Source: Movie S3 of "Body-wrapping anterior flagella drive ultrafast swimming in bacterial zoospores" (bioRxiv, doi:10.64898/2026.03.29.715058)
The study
The authors film zoospores of the soil bacterium Actinoplanes missouriensis, which are spherical motile cells released from sporangia in contact with water, to learn how their flagella propel them and whether chemotaxis genes affect their swimming.

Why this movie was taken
To see flagellar filaments and cell bodies together in freely swimming cells. Both strains carry a cysteine-substituted flagellin (fliC S260C), so filaments can be labelled with DyLight 488 maleimide. Red: zoospore bodies, by dark-field microscopy. Green: labelled flagellar filaments, by fluorescence. Both channels were recorded simultaneously on one camera with a dual-view system. Left panel, labelled WT: otherwise wild-type background. Right panel, labelled Δche clusters: chemotaxis gene clusters 1 and 2 deleted. Images were taken every 10 ms. The movie plays in real time, then in slow motion, so the printed clock (0.05 to 5.00 in the first and last frames, presumably seconds) probably restarts. Scale bars 10 µm. Temperature is probably 24°C, as in the related figure.

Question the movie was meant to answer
Where are the flagella on the cell relative to its swimming direction, in each strain?

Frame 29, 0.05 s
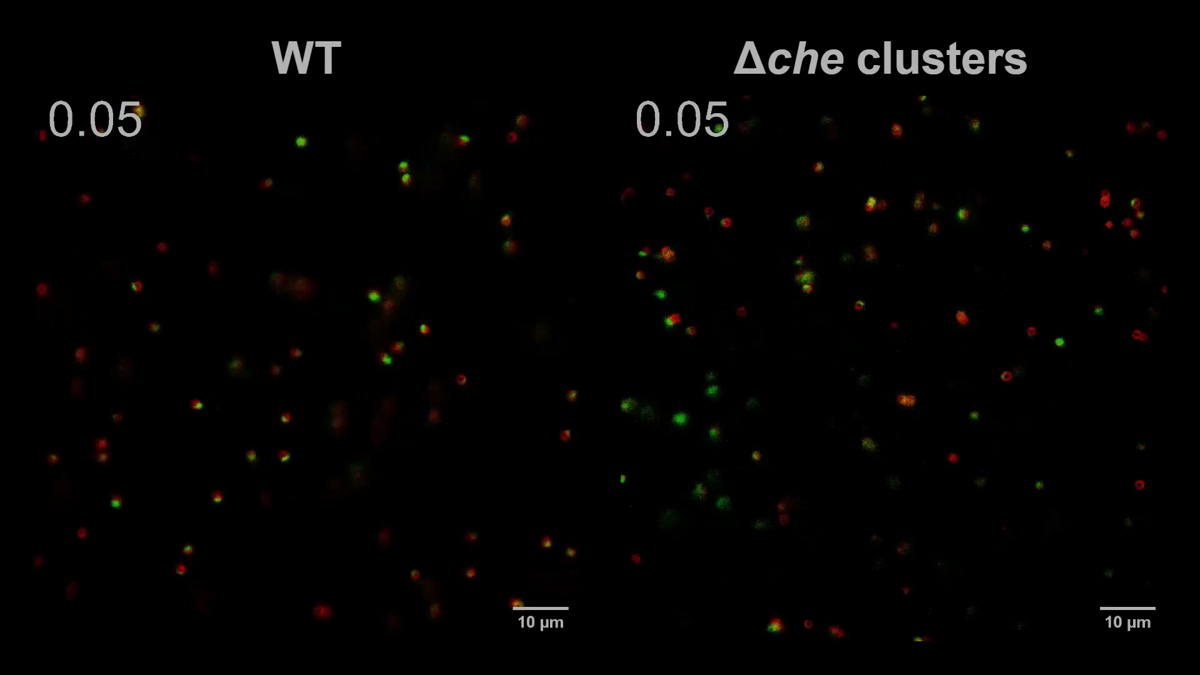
Each zoospore is a spherical Actinoplanes cell, released from a sporangium when water arrives, that swims to reach new sites. Its rotary motors, embedded in the envelope, turn helical flagellin filaments, and drag on the turning filaments pushes or pulls the body. In other bacteria, chemoreceptors control the kinase CheA, which phosphorylates CheY to change motor direction or speed. Deleting che clusters 1 and 2 therefore tests whether these genes affect where the flagella are carried during swimming, at the front, rear or side; a third predicted che locus remains, so some signalling could persist.

At this moment both strains have assembled filaments. In many cells the DyLight-labelled flagellin forms a compact patch about as large as the body, which in this species is only 1–1.2 µm wide (PMC3569393), and sits on one side of it. The patches face different ways in neighbouring cells, so a misalignment of the two channels cannot explain them all. This suggests a localized tuft of filaments held close to the body rather than filaments all around the cell, and the deletion mutant can also build it. Some bodies show little filament signal, and some blurred patches in the mutant show little body signal; focus, orientation or uneven labelling could explain both. One frame gives no swimming direction, so whether the tuft leads or trails is still open.

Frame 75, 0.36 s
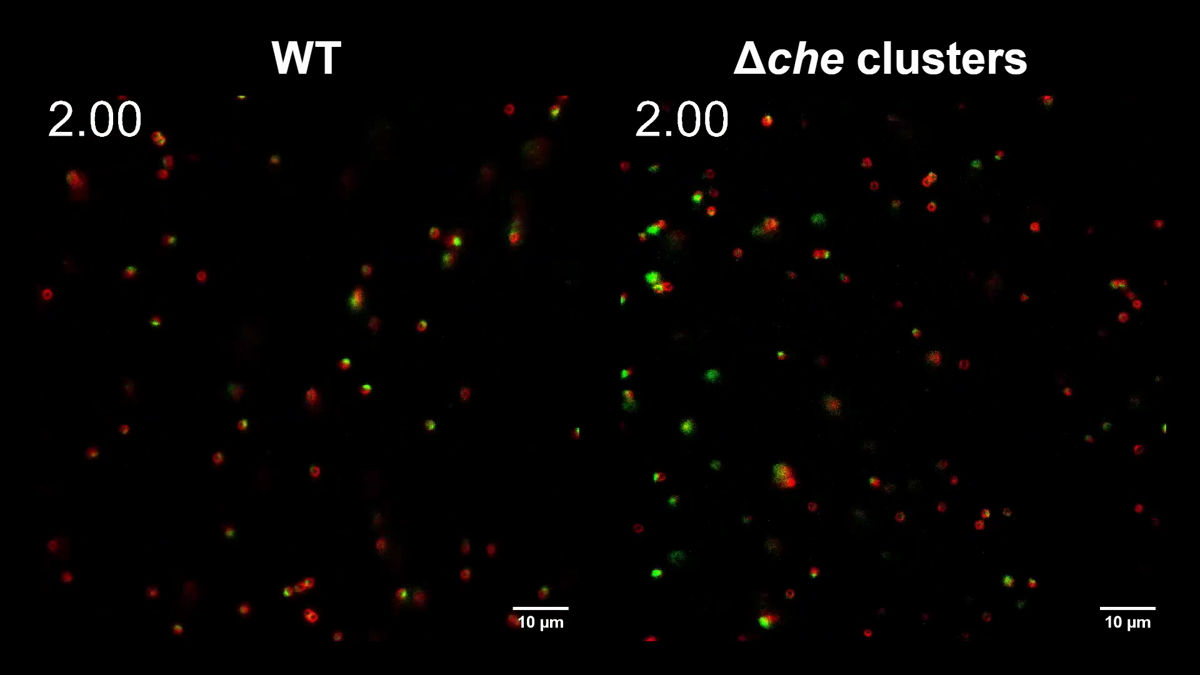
Zoospores of both strains are swimming actively, and their flagella lead. Over about 2 s on the printed clock, many cells travel at 20–80 µm/s, crossing many body diameters between views 0.3 s apart. Followed image by image, nearly every wild-type and Δche cell faster than 20 µm/s carries its labelled filaments on the advancing side, the patch centred roughly 0.3–0.4 µm ahead of the body. This lead does not grow with speed, so a time lag between the channels cannot produce it. The filaments therefore pull the body, and the motors still turn and pull without che clusters 1 and 2, consistent with chemotaxis proteins steering motors rather than powering them. The few exceptions are linked pairs or rows, in which one member's tuft can face backward while its partners carry it along.

A minority barely travel. One wild-type body with little filament signal stays almost in place. In the mutant, several filament-bright cells only drift a few micrometres, and one slow cell keeps its tuft mostly on the same side of its body, supporting a tuft anchored to one part of the surface. These may be weakly propelled, tethered or idle cells. The filament-rich look in one part of the mutant field persists, so uneven illumination or focus may contribute.

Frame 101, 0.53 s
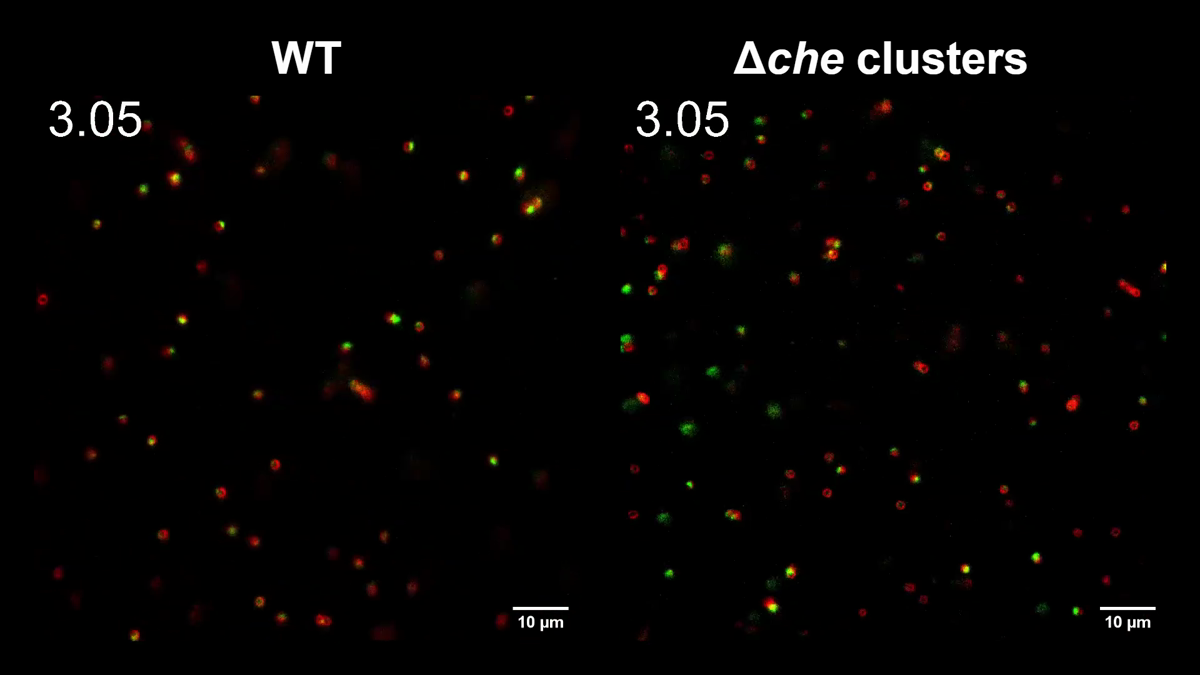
Motors in both strains deliver sustained thrust from flagella at the front. One wild-type cell covers about 45 µm in 1 s on the printed clock, some 45 µm/s along a gently curving path, with its tuft ahead of the body in almost every image. Two others, at about 40 and 33 µm/s, do the same. The tuft tilts toward one flank and back, as expected if the body wobbles or rolls against its rotating flagella, but it stays in the front half.

Δche zoospores show the same polarity. One swims about 33 µm in 0.65 s, near 50 µm/s, with a small filament patch on its leading edge, and every mutant track above 20 µm/s with a readable tuft is mostly tuft first. Loss of che clusters 1 and 2 has therefore not moved the flagella from the front.

Elsewhere, two wild-type cells move less than 2 µm over the whole interval, and one of them carries visible filaments, so having a tuft does not guarantee travel; stalled motors or surface attachment could explain this. In the mutant, a few diffuse, filament-bright patches stay put, probably stuck or out-of-focus cells, or shed filaments.

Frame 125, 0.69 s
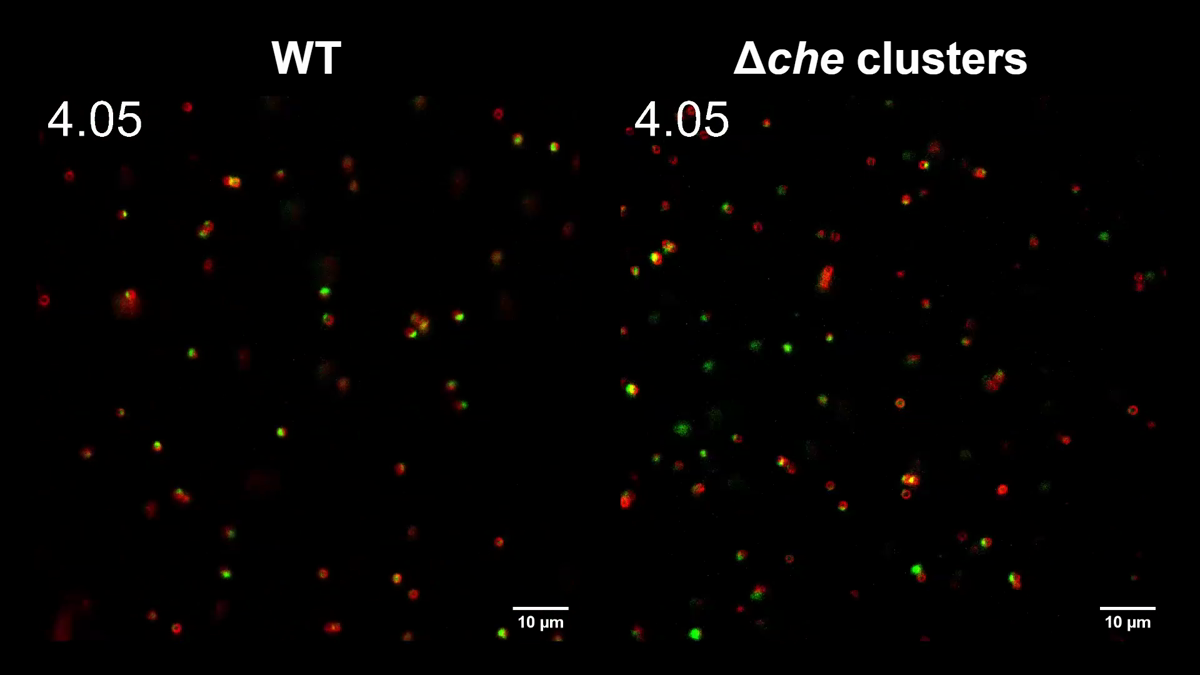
Tufts lead in both fast and slow wild-type zoospores, so weak and strong thrust have the same polarity. All the wild-type tracks above 20 µm/s with a readable tuft are mostly tuft first, including one near 65 µm/s, and nearly all creeping cells also advance toward their tuft. One covers about 6 µm in 1 s on the printed clock this way. Cells that change heading turn their tuft with them, so they turn around rather than back up.

A row of about three wild-type bodies travels together for roughly 45 µm in that second, some 45 µm/s, passing through focus. They are probably zoospores still joined after release, with enough combined thrust to match many single cells. Tufts show on several bodies but share no clear side, so in a chain some members may be carried in a direction their own tuft does not face.

Δche singles behave like wild type: one swims about 27 µm in 0.43 s, near 60 µm/s, with its filament patch steadily ahead of its body. An elongated mutant clump shifts only about 5 µm. The slowest mutants are less reliable, because several share a drift of about 2 µm/s in one direction, which suggests weak flow.

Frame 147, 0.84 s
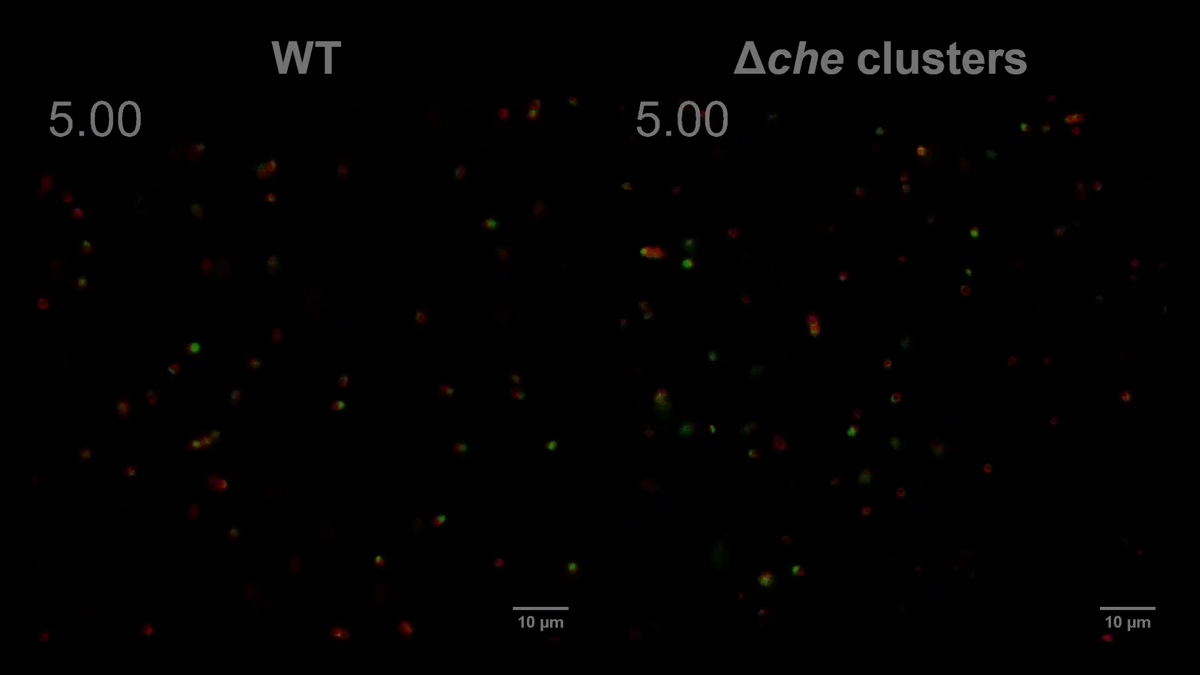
Δche zoospores pull themselves with a leading tuft just as wild-type cells do. One mutant can be followed for about 0.95 s on the printed clock, covering some 35 µm at roughly 37 µm/s with its filament patch ahead of the body throughout. Another crosses about 40 µm in 0.47 s, near 85 µm/s, with its tuft also leading. In wild type, one cell swims about 30 µm at 31 µm/s and others reach 55–60 µm/s, each tuft ahead of its body. Leading tufts, and fast propulsion by them, therefore do not require che clusters 1 and 2.

A mutant pair travelling at about 34 µm/s has filaments in various positions between and beside its bodies, so linked cells need not all face forward. A mutant clump advances steadily by about 8–9 µm, against the weak drift of slow neighbours, so its motion is probably active. Another, of two or three bodies, shifts and reorients but travels only 2–3 µm, probably because its cells' tufts pull in different directions or it is lightly tethered. The final dimming is a video fade affecting the labels too, not filament loss.

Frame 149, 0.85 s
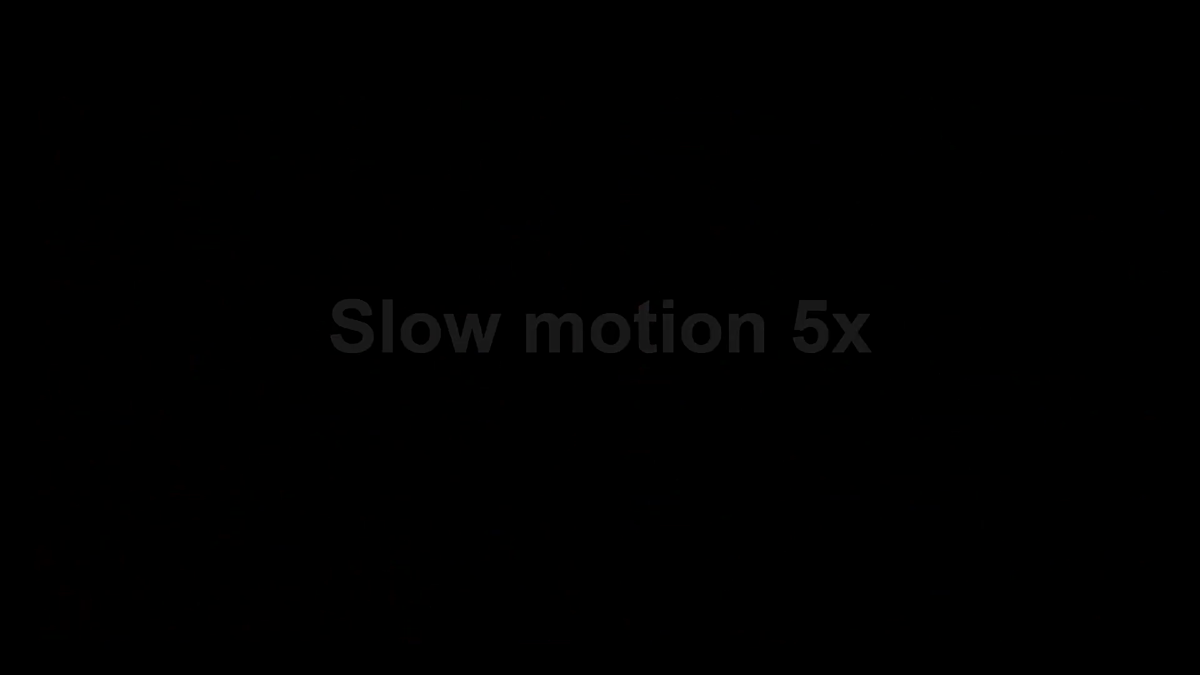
No zoospore is visible here: a title card announcing fivefold slow motion replaces both strains, so the loss of body and flagellin signal is an edit and says nothing about the cells. The working picture stands: a one-sided tuft that leads the body in swimming cells of both strains, with linked cells as the exceptions.

Slower playback should make tuft and body easier to follow together. A zoospore swimming at about 40 µm/s moves only some 0.4 µm between images taken 10 ms apart, less than its own width. Individual filament turns will probably stay blurred, because flagellar motors in other bacteria often spin at a hundred or more turns per second. If the same 5 s is replayed, it will test the earlier tracks rather than add independent cells.

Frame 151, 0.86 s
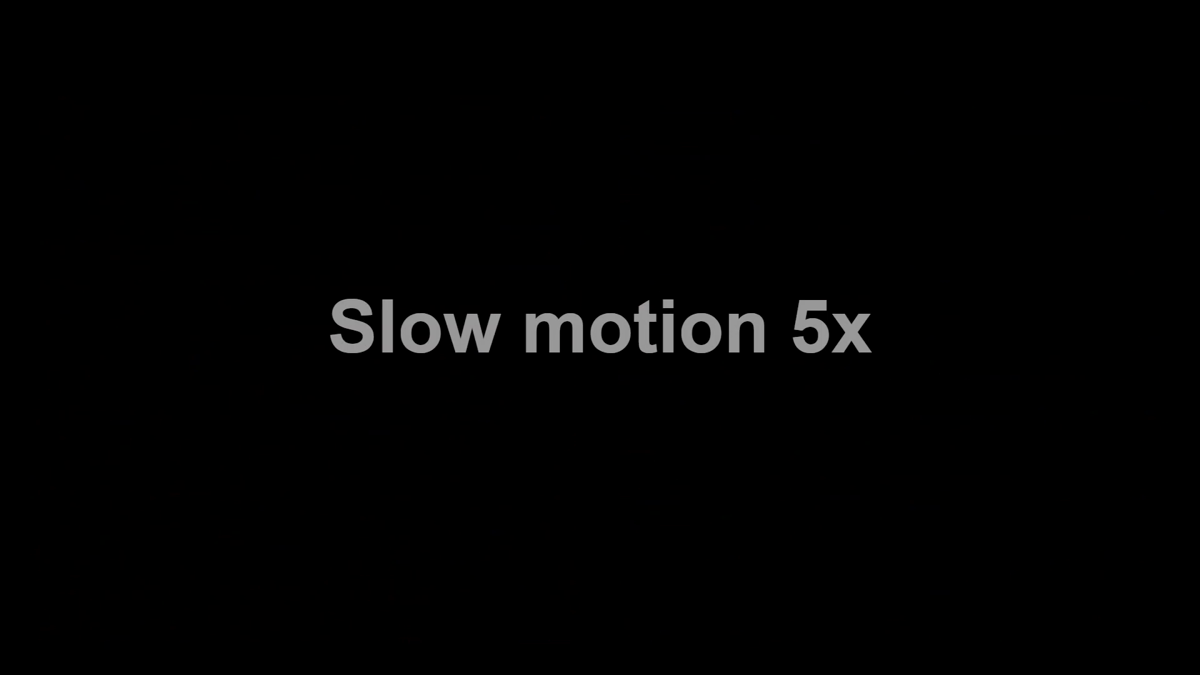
The zoospores of both strains are still out of view. Only the slow-motion title has brightened, so this interval adds nothing about motors, filaments or swimming direction, and the tuft-first picture is unchanged.

The most informative cells for steering are those that change direction. If the tuft swings round with the body and leads again, the cell has reoriented while its flagella keep pulling. If the body backs up with the tuft now trailing, the motors have probably switched rotation or the filaments have changed shape, turning pull into push. In other bacteria, CheY-type signalling controls such switching, so a loss of reversals in the Δche cells, with tuft-first swimming retained, would suggest that the pathway steers the cell without setting its basic swimming polarity.

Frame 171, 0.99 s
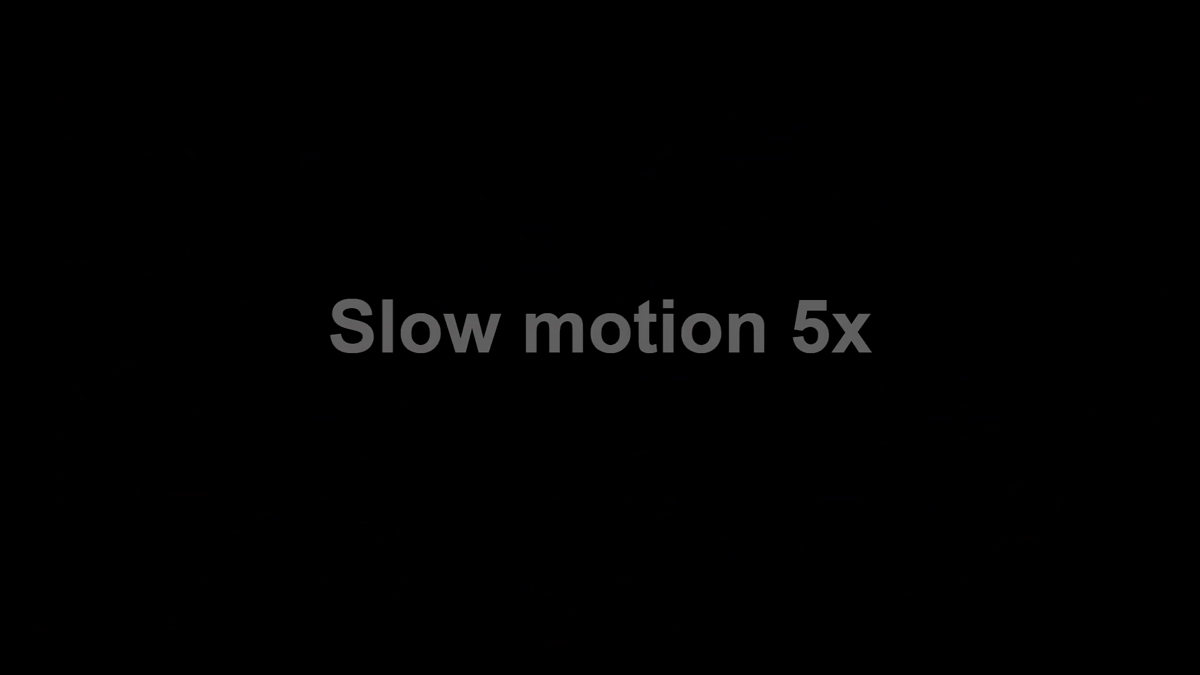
No zoospore of either strain is in view; the slow-motion title only brightens and fades, so nothing is learned about motors or filaments.

One physical point will help in reading the replay. For a body 1–2 µm wide in water, viscous drag overwhelms inertia, so a zoospore should stop within about a microsecond once thrust ceases, coasting far less than its own width. Its movement between images therefore reports the thrust its flagella are making then, apart from drift and Brownian motion. A tuft ahead of a steadily advancing body would mean active pulling, not momentum left from an earlier push. Slow cells are less reliable, because Brownian rotation can turn so small a sphere noticeably within a second or so, and flow can carry it whichever way its tuft faces.

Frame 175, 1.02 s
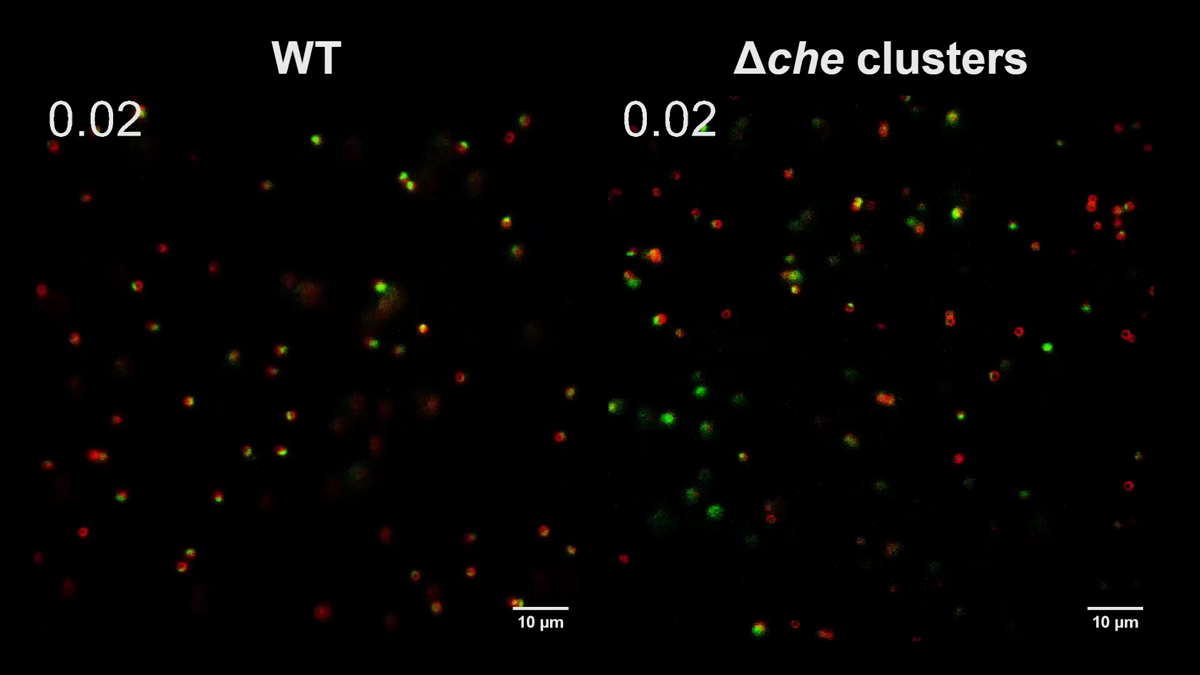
Zoospores of both strains are back in view with their flagellar tufts in place. The clock has restarted at 0.02 s, so these are probably the same cells near the start of the recording, not an independent sample. One view gives no swimming direction, so it adds nothing to the front-or-rear question.

The arrangement of the flagella is clear in some sharply focused cells. In a wild-type zoospore and several Δche zoospores, the labelled flagellin sits as a cap or tuft against one side of the body, facing different ways in different cells. Where it overlaps the body, the tuft probably points along the line of sight. The filament signal reaches only about a body width, whereas *E. coli* filaments several micrometres long extend well beyond the cell. The filaments may be short, or longer ones may curve back around the body; at this resolution, and with rotation blurred into one patch within each exposure, the two look alike. Either way, several filaments probably act together.

Mutant bodies also sit in touching pairs or small groups, perhaps incompletely separated after release.

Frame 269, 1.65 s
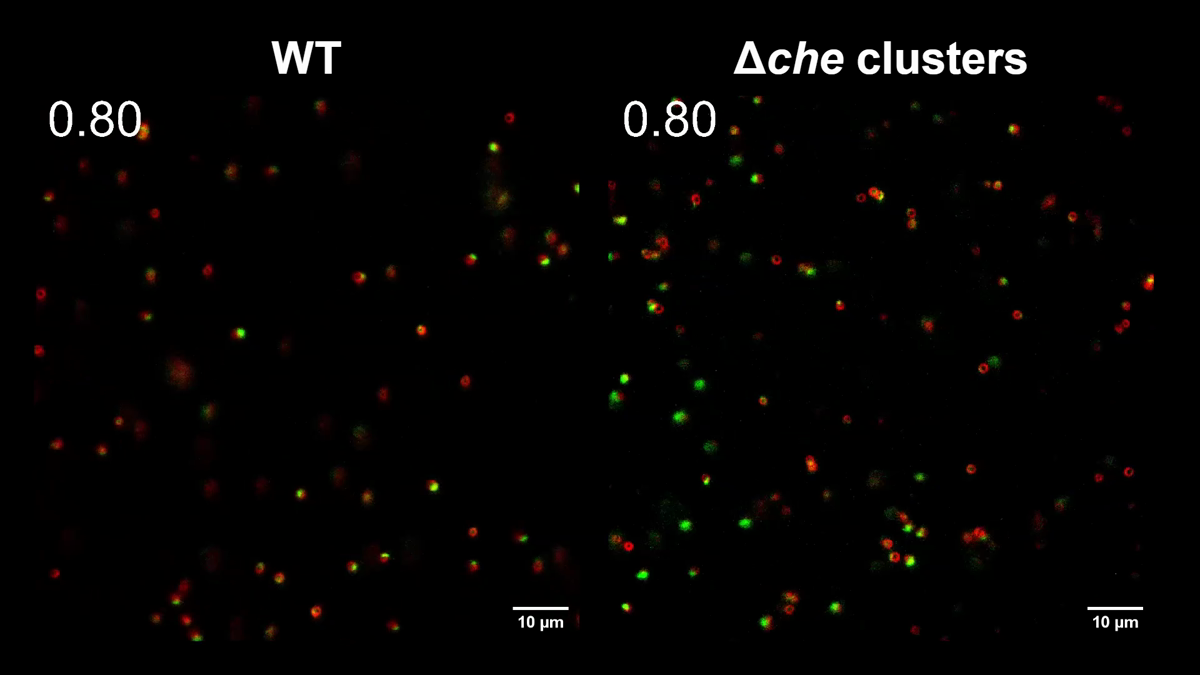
Flagella on fast zoospores of both strains pull from the front. One wild-type cell swims nearly straight for some 22 µm in 0.4 s, about 55 µm/s, with its tuft on the advancing side, and others reach 70 µm/s or more with the same polarity. Because drag stops so small a body almost at once, these speeds require continuous motor torque.

Δche cells match this. One covers about 36 µm in half a second, some 70 µm/s, curving with its bright tuft toward the leading side. A slower mutant swims at about 31 µm/s for nearly 0.8 s, its tuft swinging as the heading bends but always in the front half. Neither polarity nor strong thrust therefore depends on che clusters 1 and 2.

A joined row of wild-type bodies curves through roughly 25–30 µm in half a second before leaving focus, so linked cells can nearly match the fast singles. In this row, and in a mutant pair, a bright tuft sits on the rear member, which its partners must partly carry along. One filament-bearing wild-type cell stays fixed throughout, probably attached, and some Δche clumps hardly travel.

